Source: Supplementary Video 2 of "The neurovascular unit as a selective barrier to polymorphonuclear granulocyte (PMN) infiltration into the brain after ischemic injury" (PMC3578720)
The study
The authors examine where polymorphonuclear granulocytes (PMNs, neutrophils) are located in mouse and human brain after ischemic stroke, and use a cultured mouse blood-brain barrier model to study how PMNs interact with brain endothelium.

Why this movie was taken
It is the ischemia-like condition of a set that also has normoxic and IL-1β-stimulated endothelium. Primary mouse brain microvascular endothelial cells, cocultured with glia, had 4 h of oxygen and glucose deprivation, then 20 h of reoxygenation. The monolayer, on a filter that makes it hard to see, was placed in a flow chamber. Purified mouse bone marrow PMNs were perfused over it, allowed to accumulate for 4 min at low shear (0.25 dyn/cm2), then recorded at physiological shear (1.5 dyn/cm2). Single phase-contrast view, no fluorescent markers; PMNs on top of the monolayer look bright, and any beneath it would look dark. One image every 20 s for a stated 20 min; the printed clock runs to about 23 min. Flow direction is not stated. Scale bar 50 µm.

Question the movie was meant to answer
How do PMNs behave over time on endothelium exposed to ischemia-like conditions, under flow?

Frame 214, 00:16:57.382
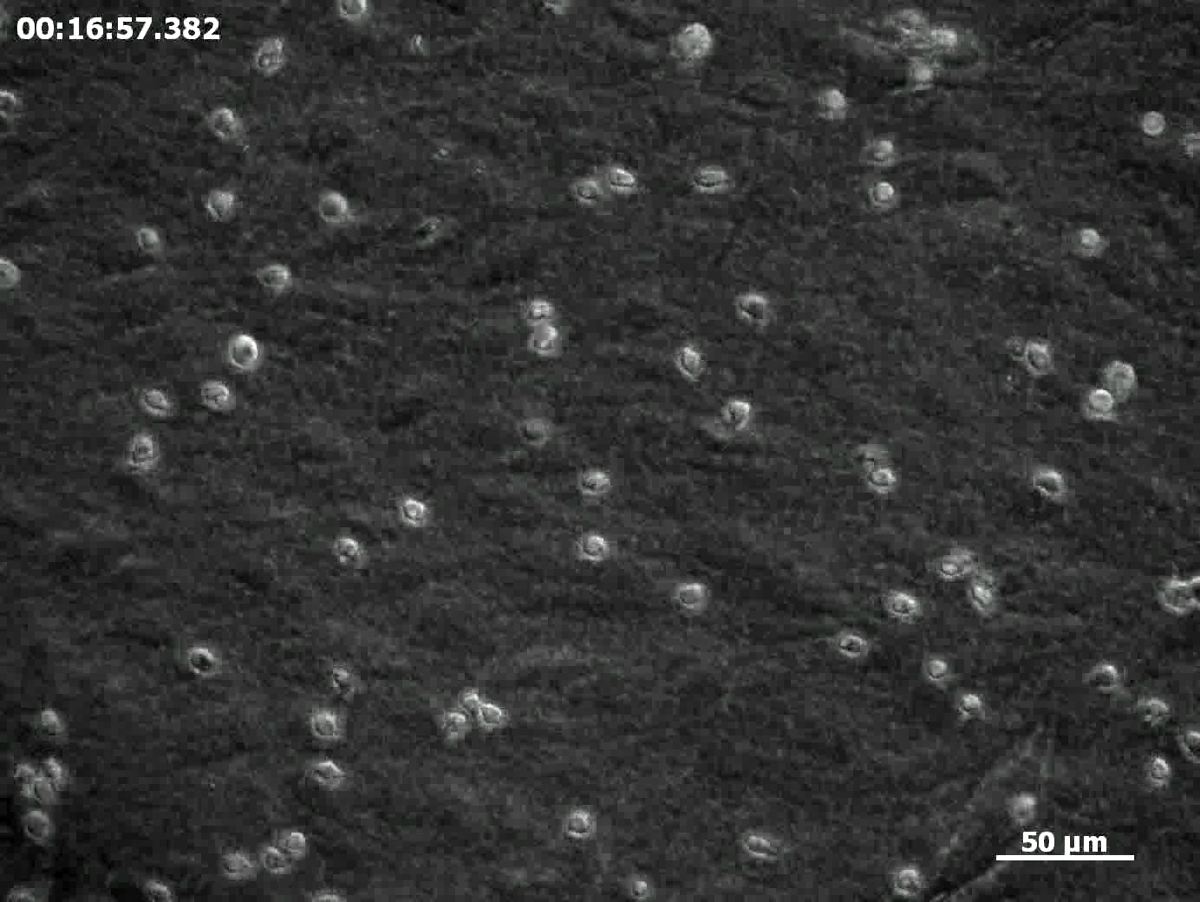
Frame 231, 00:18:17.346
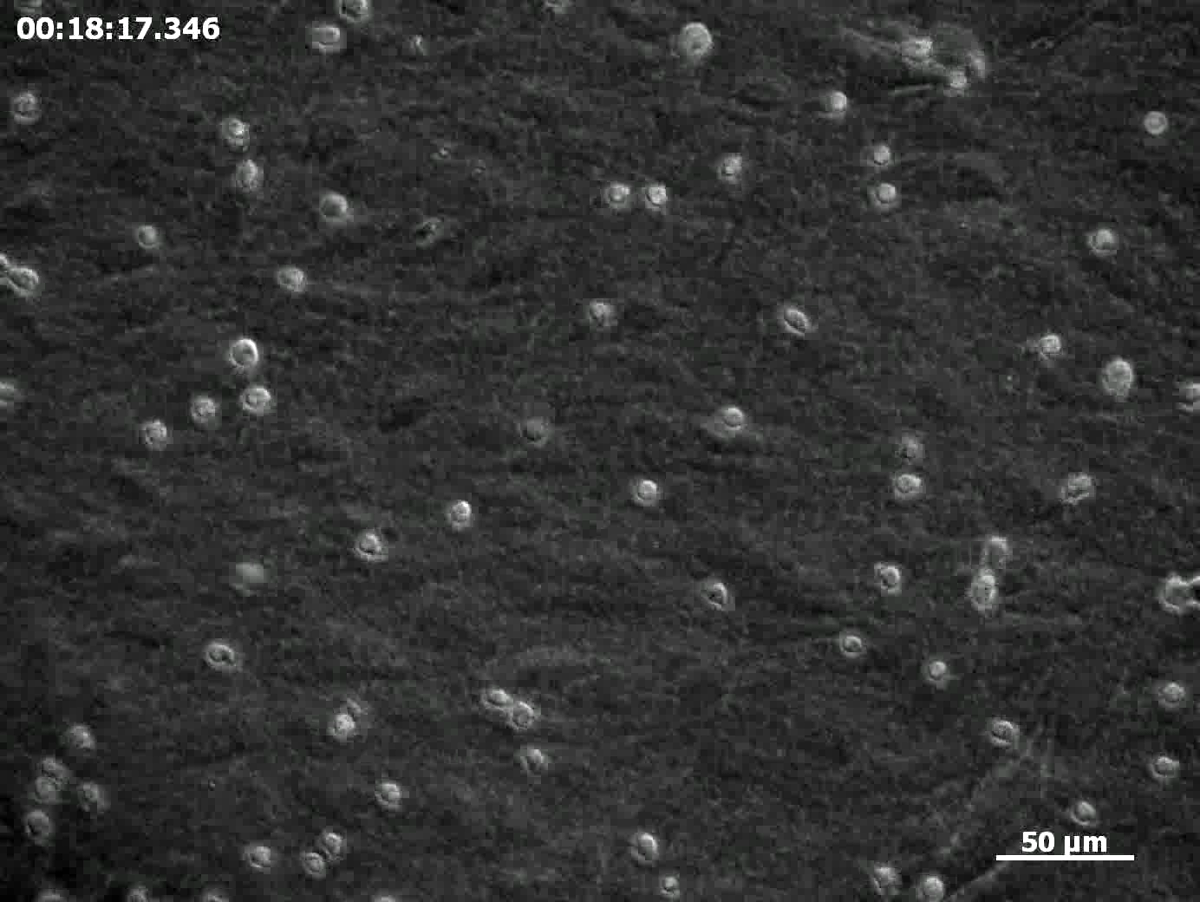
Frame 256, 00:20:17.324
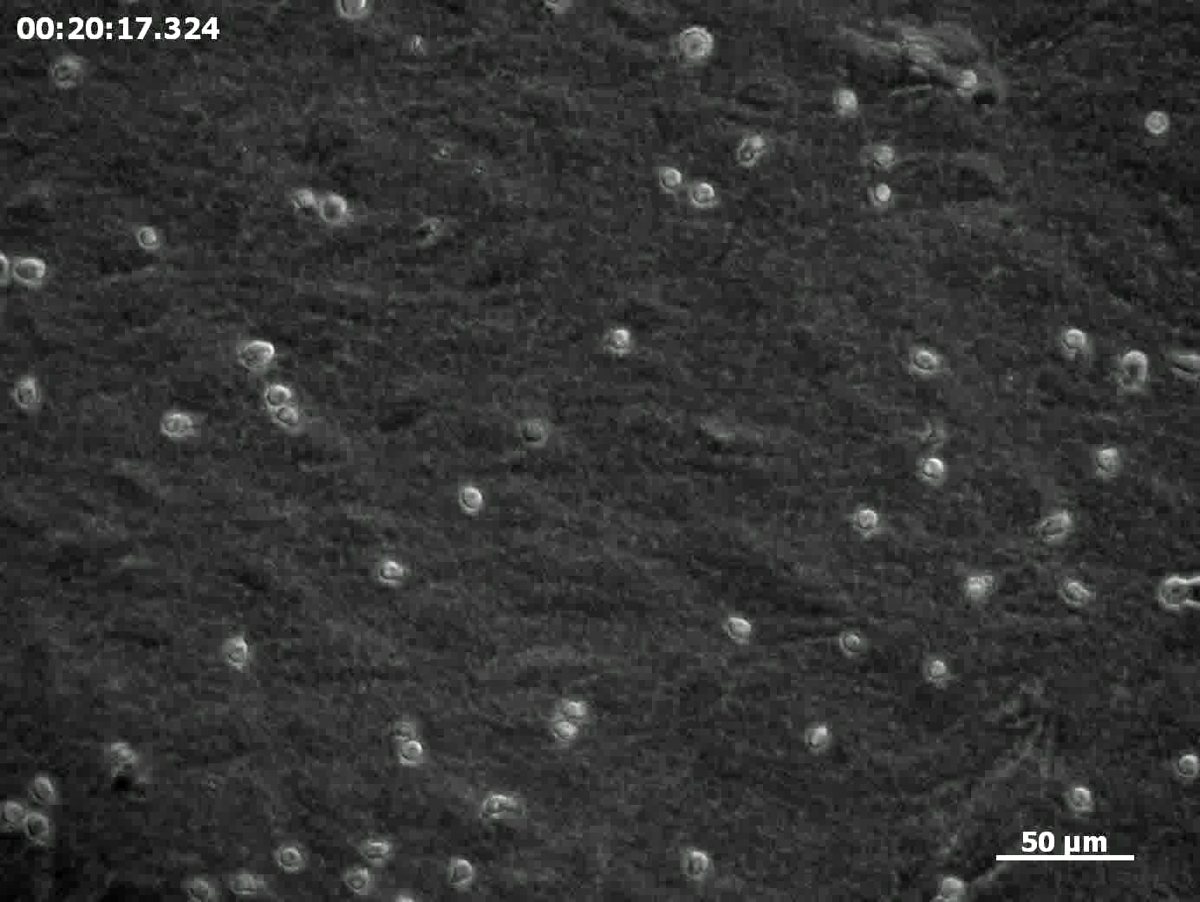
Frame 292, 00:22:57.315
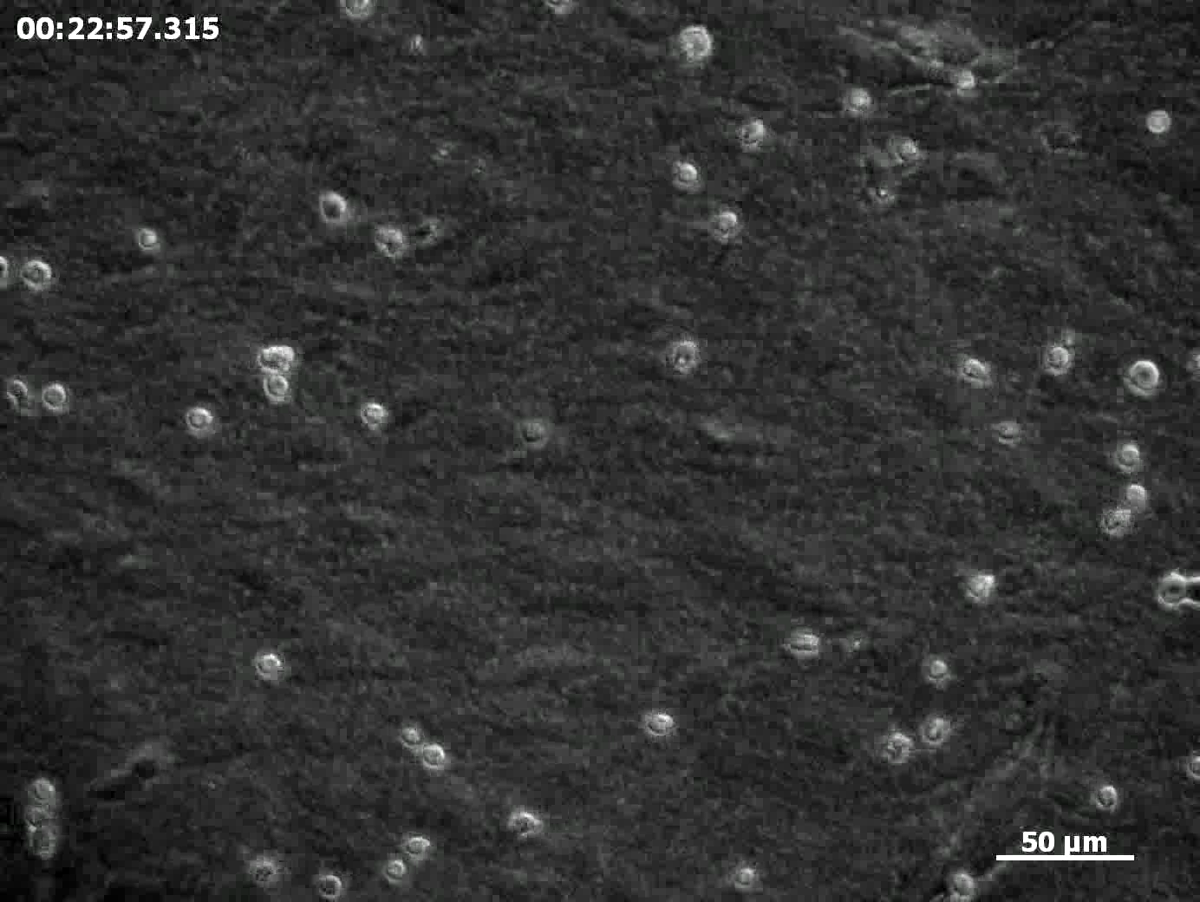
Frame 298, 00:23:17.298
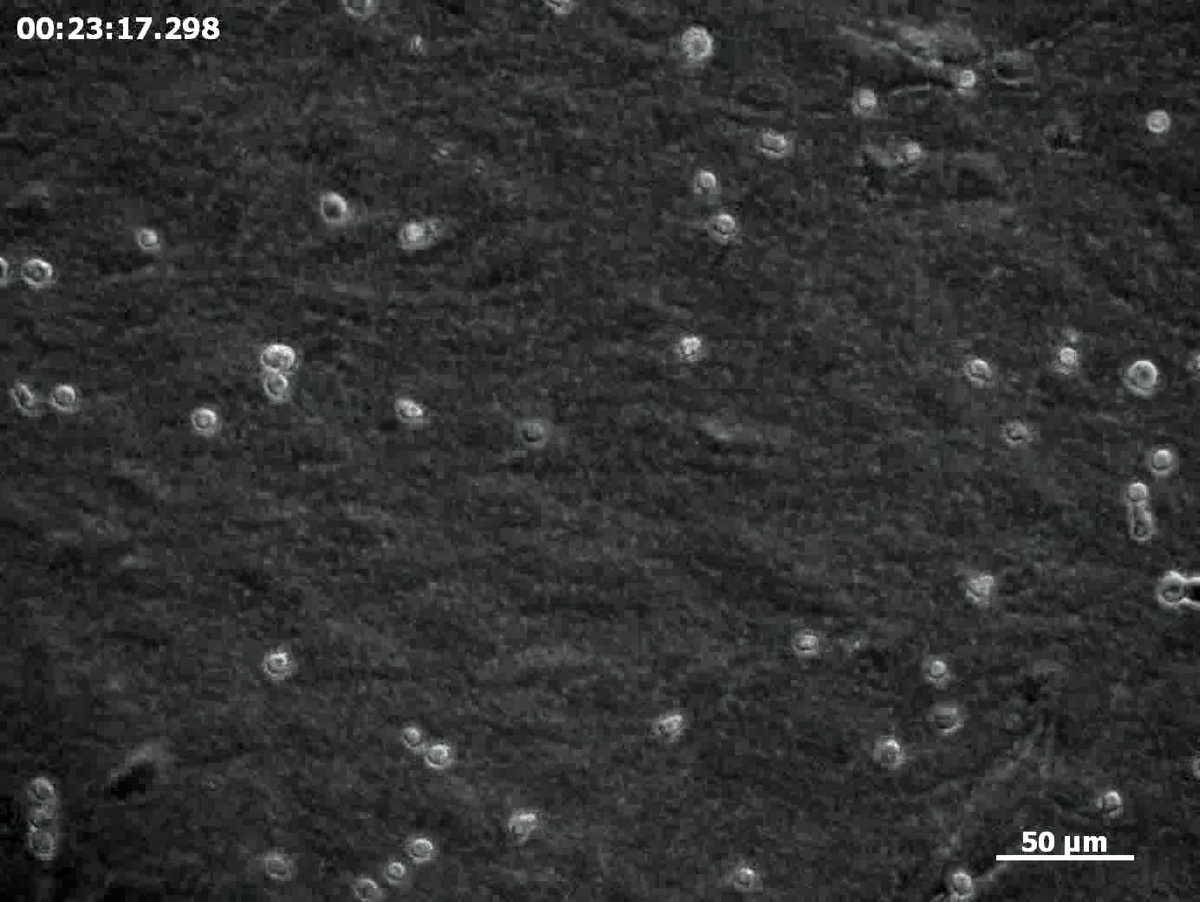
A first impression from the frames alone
Bright PMNs turn into phase-dark bodies that keep moving, an apparent late crossing on OGD endothelium. Seen: at each place a PMN that had been bright dims or darkens. Afterwards a dark, low-relief body moves: about 30 µm at upper right, with smaller shifts and shape changes at the other two sites. Established: PMNs beneath the monolayer are expected to look dark in this assay. Inference: a few PMNs probably sink between or under endothelial cells and then crawl. Motion rules out a filter feature, but extreme luminal flattening remains possible.

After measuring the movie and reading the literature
A few neutrophils slip under "ischemic" endothelium
Late in this movie three neutrophils clearly, and two more briefly at the very end, turn from bright to dark in the way neutrophils beneath the cell layer do; the paper's text says none cross under this condition, but its bar chart already plots a small number about equal to the untreated control.

What could not be tested comes first: there is no depth information, junction marker or shear step, so crossing is inferred; and there is one movie per condition, so no effect of ischemia can be claimed.

The paper's text says neutrophils do not cross endothelium after oxygen and glucose deprivation. The movie indicates that a few do. At all three reported places a bright neutrophil is replaced by a dark body that lasts at least five distinct images. At upper right it crawls 29 µm before fading. At lower right a bright cell shrinks, almost vanishes and becomes a dark body that shifts 7.5 µm. At lower left one of two neighbours darkens; its later track is uncertain because the cells overlap. Two more cells, the lower-left neighbour and one at (872,175), shrink to bright dots and turn dark only in the last images. So there are three firm and two provisional events among roughly 61-98 cells, 3-8%.

The same change is seen in the IL-1β movie in cells the authors arrow as diapedesing, and dark means beneath in this assay's published convention. Neighbours stay sharp, so focus is not the cause. Darkness alone was not decisive: ghosts of departed cells can be as deep, and 8 of 12 automatic tracks in this movie were false on viewing.

It is not specific to the ischemia-like condition. The normoxic movie has one convincing body, and Fig. 4b plots roughly 2-3% diapedesis for both normoxia and OGD against about 42% for IL-1β. The reader's interpretation is therefore supported, and the finding is already in the authors' graph. 'Did not result in diapedesis' is best read as 'not above baseline'. Against that reading, three to five events is at or above the plotted bar and above the single normoxic event.

What print leaves out is timing. No persistent dark body in this movie starts before about 19 min, and only about two cells are dark by 20:00, the stated recording length. In the normoxic movie the one body is tracked from frame 192 at latest, about 15 min, and IL-1β dark bodies appear well before 19 min. That is compatible with a delay, but one normoxic event cannot establish it. Cause and mechanism are untested.

A deciding test is a 60 min recording of OGD and normoxic monolayers with labelled neutrophils and a junction marker, counting crossings per remaining cell. Excess crossing on OGD only after 20 min would put a time limit on the paper's conclusion; equal counts would mean baseline leakage.

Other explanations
1. Extreme luminal flattening: 8%. For: phase contrast only, no z. Against: shrinking bright remnant, crawling low-relief body, match to arrowed cells.
2. Focus or illumination shift: 1%. Neighbours stay bright and sharp. A real focus/illumination change around frames 217-265 of the normoxic movie could hide control events.
3. Compression or background ghosts: under 1% for the three persistent events, up to 5% for the two short ones; they explain many automatic detections.
4. Crossing promoted by OGD: about 25%. For: 3-5 events versus 1, two of the sites beside ridges. Against: equal bars in Fig. 4b at n=3; one movie each.
5. PMN death: 3%. Against: upper-right body travels 29 µm; less well excluded for the bodies that barely move.

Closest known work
PMC3578720 (opened): nearest; the same experiment, and Fig. 4b already quantifies rare diapedesis on OGD endothelium equal to normoxia. Left as new: only that the crossings are visible in Video 2, and their timing.
PMC3560242 (opened, passages): same pMBMEC flow assay with T cells; phase-dark = beneath. Different leukocyte and stimulus.
PMC8437435 (opened, passages): neutrophil exit hotspots on TNF-α HUVEC; resembles two neighbours crossing at one place. No ischemia.
PMC13360297 (opened, passages): more immune-cell transmigration after OGD-R in human BBB organoids; not a flow monolayer, opposite emphasis.
PMC6513908 (opened, passages): in vivo, neutrophils cross endothelium to perivascular spaces after ischemia, citing the source paper.
PMC10503216, PMC5854356: listings only, not opened.

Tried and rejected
First automatic count: three of four normoxic detections and two OGD ones were ghosts or halos. Second search with bright cells masked: 8 of 12 OGD tracks rejected on viewing; it needs at least 3 images, so it cannot find the two short events. Of the 32 IL-1β tracks, 22 were viewed and several were halos; no exact true count is claimed. An early dark spot at lower left (frames 166-183) was a gap among bright cells. Re-brightening: only lower left, frames 264-277, is ambiguous. Flow resistance was not tested, and OGD versus normoxia was not statistically tested (one movie each).

